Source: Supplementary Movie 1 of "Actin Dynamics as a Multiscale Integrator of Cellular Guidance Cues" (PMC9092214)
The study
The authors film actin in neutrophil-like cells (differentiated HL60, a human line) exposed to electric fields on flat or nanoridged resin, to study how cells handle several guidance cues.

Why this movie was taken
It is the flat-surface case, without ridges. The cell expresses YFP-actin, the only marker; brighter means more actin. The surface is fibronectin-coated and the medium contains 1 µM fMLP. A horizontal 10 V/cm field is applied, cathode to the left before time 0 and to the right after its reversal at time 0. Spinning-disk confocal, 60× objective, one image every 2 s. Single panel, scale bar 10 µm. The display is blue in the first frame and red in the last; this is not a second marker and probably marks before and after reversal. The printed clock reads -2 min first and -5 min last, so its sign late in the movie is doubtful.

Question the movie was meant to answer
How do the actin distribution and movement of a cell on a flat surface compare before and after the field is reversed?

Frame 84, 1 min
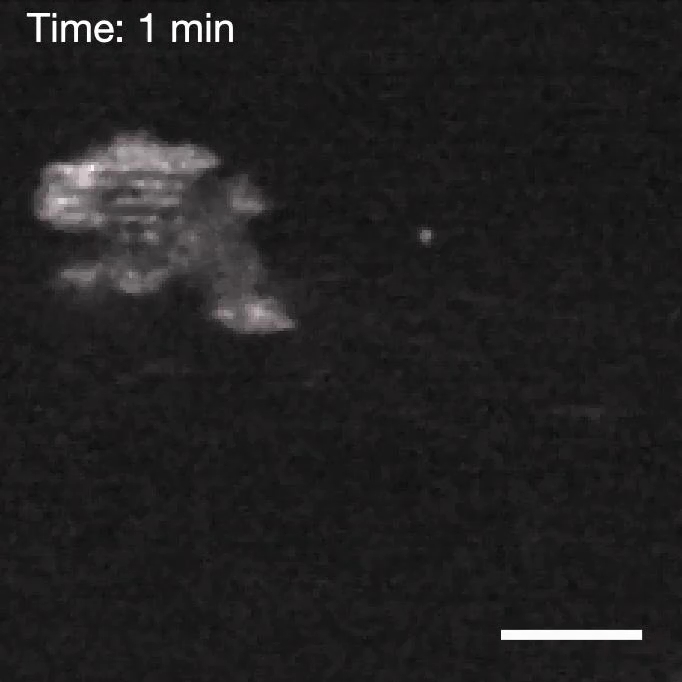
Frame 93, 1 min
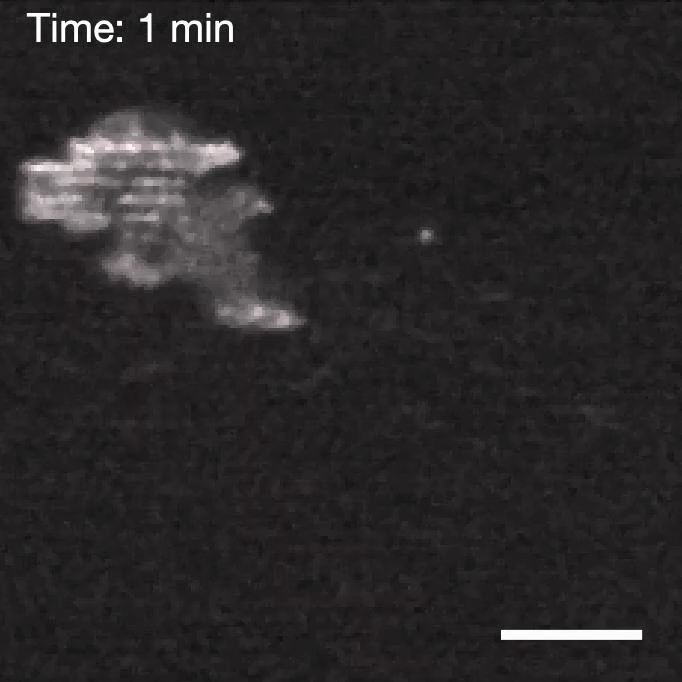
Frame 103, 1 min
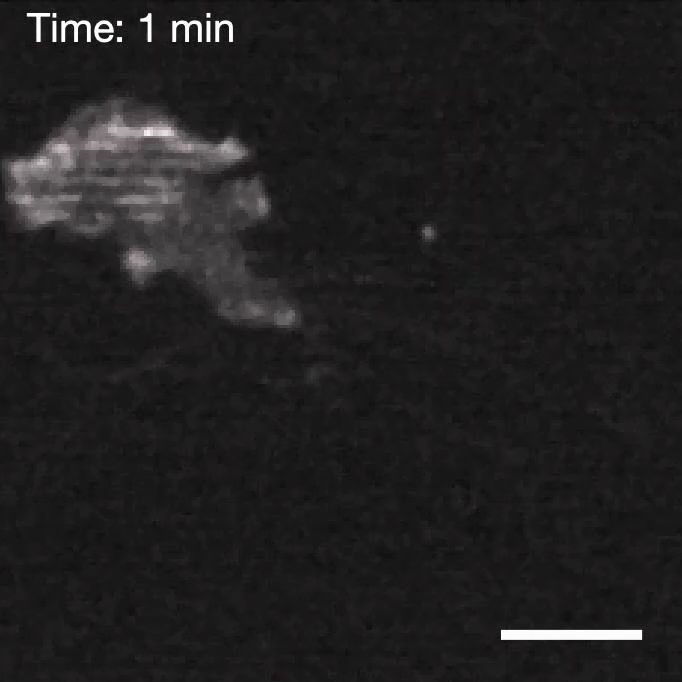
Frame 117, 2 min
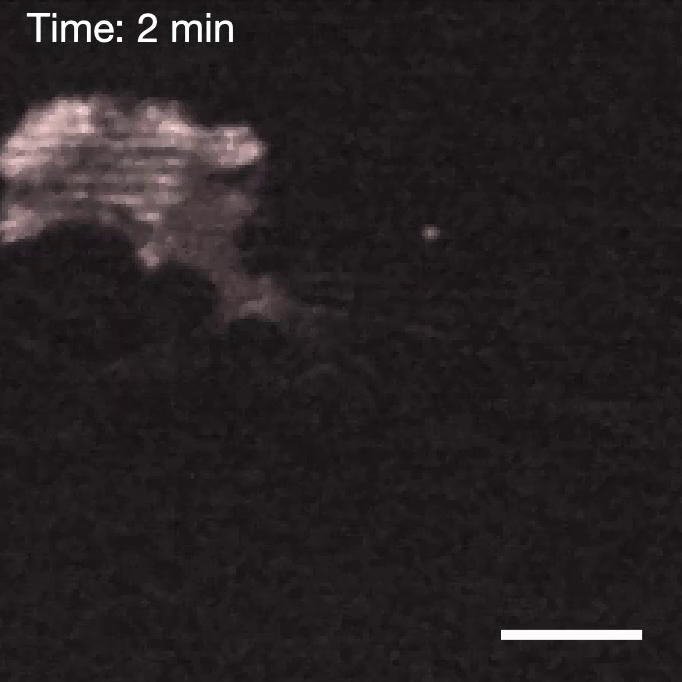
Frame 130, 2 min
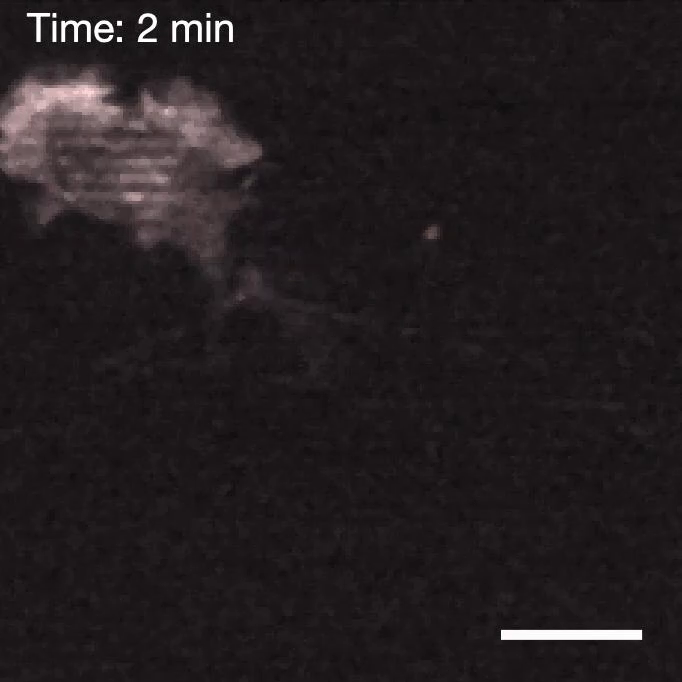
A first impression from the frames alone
The actin band crosses the substrate in discrete jumps of about one streak spacing. Frames: as the upper front advances perpendicular to the field, the brightest line does not slide outward but appears about 1.3 µm farther out, while inner streaks stay in register with the substrate. Established: WASP-dependent actin assembly is favoured where ridges indent neutrophil-like cells. Inference: cross-ridge protrusion may proceed by serial ignition of neighbouring ridge-bound actin sites, which would make the ridges a discrete lattice for an excitable actin system.

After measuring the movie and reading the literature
Brightest actin line steps from ridge to ridge
In two neutrophil-like cells crossing tiny parallel ridges, the brightest line of actin jumps from one ridge to the next, but such jumps also arise from a smoothly moving front that simply looks brighter over each ridge, so the films do not show that the front itself hops.

Tests that would settle the mechanism (varied ridge spacing, a membrane marker, WASP-null cells) cannot be run on these films, and the optical blur was not measured. What follows separates what is seen from what stays untested.

Seen: the brightest actin line does step. After drift correction it dwells at successive streak positions and skips by about one period, 17.8 px or 1.26 um by the scale bar. About two thirds of its net travel comes from near-period steps. The file is mislabelled: it is the cell of Fig 1D on ridges parallel to the field, so Video2 is the flat control and Video3 the perpendicular-ridge repeat. Stepping occurs in 3 of 3 ridge fronts (two cells) and is lattice-locked in 0 of 2 flat fronts (one cell). Drift, splicing and compression are poor explanations.

Untested: the cause. A peak position is a nonlinear readout, so a smoothly moving band that is brighter over fixed ridges will have a jumping peak. A simulated band using the flat cell's profile reproduced the main-movie jump share and locking with 30% ridge brightening and 3-px blur; with 5-px blur it needed about 100%. The outer edge, meanwhile, advances mostly in small increments.

Arrival time, which cancels fixed brightness apart from blur, is the better test. Its staircase, as a fraction of a period, is 0.008 on flat resin, 0.068 in the main movie and 0.075 in the faster Video3 front. Continuous simulations give 0.02-0.11 and full hopping 0.20-0.23. Several results cut against a purely continuous front: the slower Video3 front reaches 0.147, beyond every continuous simulation; half-hop simulations overlap the other two fronts; and the phase between timing and brightness differs from the continuous prediction. Against hopping, main-movie false periods gave amplitudes larger than the true one.

So full serial ignition of an excitable ridge lattice is not shown and is unlikely; partial pausing, suggested by 1 of 3 fronts, remains possible. Ridge brightening itself is expected: in HL60 cells WASP gathers on ridge tops and supports Arp2/3 recruitment at inward curvature. With actin as the only marker, extra membrane in the optical section would look the same.

The source paper describes one-dimensional waves along ridges, but its kymograph of this cell runs along them, and it reports no cross-ridge step or dwell. Dictyostelium waves can move coordinately across several ridges, and theory has a ring breaking and reforming at a ridge. Older ridge papers were not readable here. What is left as new is modest: a measured step, and a warning that it need not mean hopping.

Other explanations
1. Serial ignition of discrete ridge sites (first reader), about 5% in full form. For: jumps in 3 of 3 ridge fronts; step-like arrival curves in wide windows (without flicker correction or null). Against: full-hop simulation 0.20-0.23 exceeds 3 of 3 fronts; main-movie arrival amplitude at false periods (0.89, 1.16, 0.96 frames) exceeds that at the true one (0.75), a check.
2. Partial pausing at ridges, about 33%. For: 1 of 3 fronts (Video3 left) beyond continuous simulations; phase differences and weak edge locking; edge-speed modulation 0.14-0.32 on ridges, 0.04-0.15 on flat. Against: edge-speed ranges overlap, and continuous simulations give 0.05-0.38 for modulation 0.3-2.
3. Optics or topography only: ridges lift ventral membrane and add membrane within the optical section. Gives the same multiplicative pattern; it is one form of the best explanation and cannot be separated with actin as sole marker. Published WASP/Arp2/3 enrichment (PMC8719638) makes real ridge actin plausible.
4. Drift, splicing or compression steps, under 2%: fixed-spot correction, no repeated or spliced frame in the range, no lattice locking on flat.
5. Edge-led consolidation: the lamellipodium glides ahead and actin later builds on the ridge. Compatible with the leading edge; untested.

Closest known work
NEAREST: PMC9092214 (source, opened): ridge-registered one-dimensional actin waves in the same cells. Left as new: the cross-ridge step measurement, and the test that a continuous front can mimic it.
PMC8942472 (opened, passages): giant Dictyostelium on nanoridges; waves mostly along single ridges, some moving coordinately across several in a field, perpendicular spread limited. Different cell; no step or dwell in passages read.
PMC8719638 (opened, passages): HL60 on 800 x 800 nm ridges; WASP puncta on inward-curving ridges, often stationary puncta, Arp2/3 recruitment at beads partly WASP-dependent. Explains fixed bright ridge actin; no front stepping in passages read.
PMC7140849 (opened, passages): theory; an actin ring meeting one ridge breaks and reforms through curvature.
PMC8479871 (opened, passages): curvature pins PIP3 waves in Dictyostelium.
PMC12457675 (opened, passages): neurons on ridges; searches for hop/jump/discrete found no actin stepping.
PMC8185649 (abstract only): WAVE complex at saddle curvature.
Not readable here: ridge papers cited by the source (Driscoll 2014, Sun 2015, Hui 2014, Ketchum 2018), so prior description of stepping cannot be excluded.

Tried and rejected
Time-of-maximum waiting share: flat 0.30-0.36, ridged 0.31-0.39, continuous simulation 0.30-0.44; uninformative. Time-of-maximum staircase: main 0.059, Video3 0.043 and 0.076, below continuous simulations with modulation (0.12-0.145), so that statistic favours neither hopping nor the simple simulation in detail. Wide-window arrival curves looked like hopping but lacked flicker correction and a null. Main-movie arrival amplitude at false periods equalled or exceeded the true one. An 18.1-px lattice from five interior peaks drifted in phase; 17.75 px was used later. Simulated hop phase, ridge width and blur are assumptions.

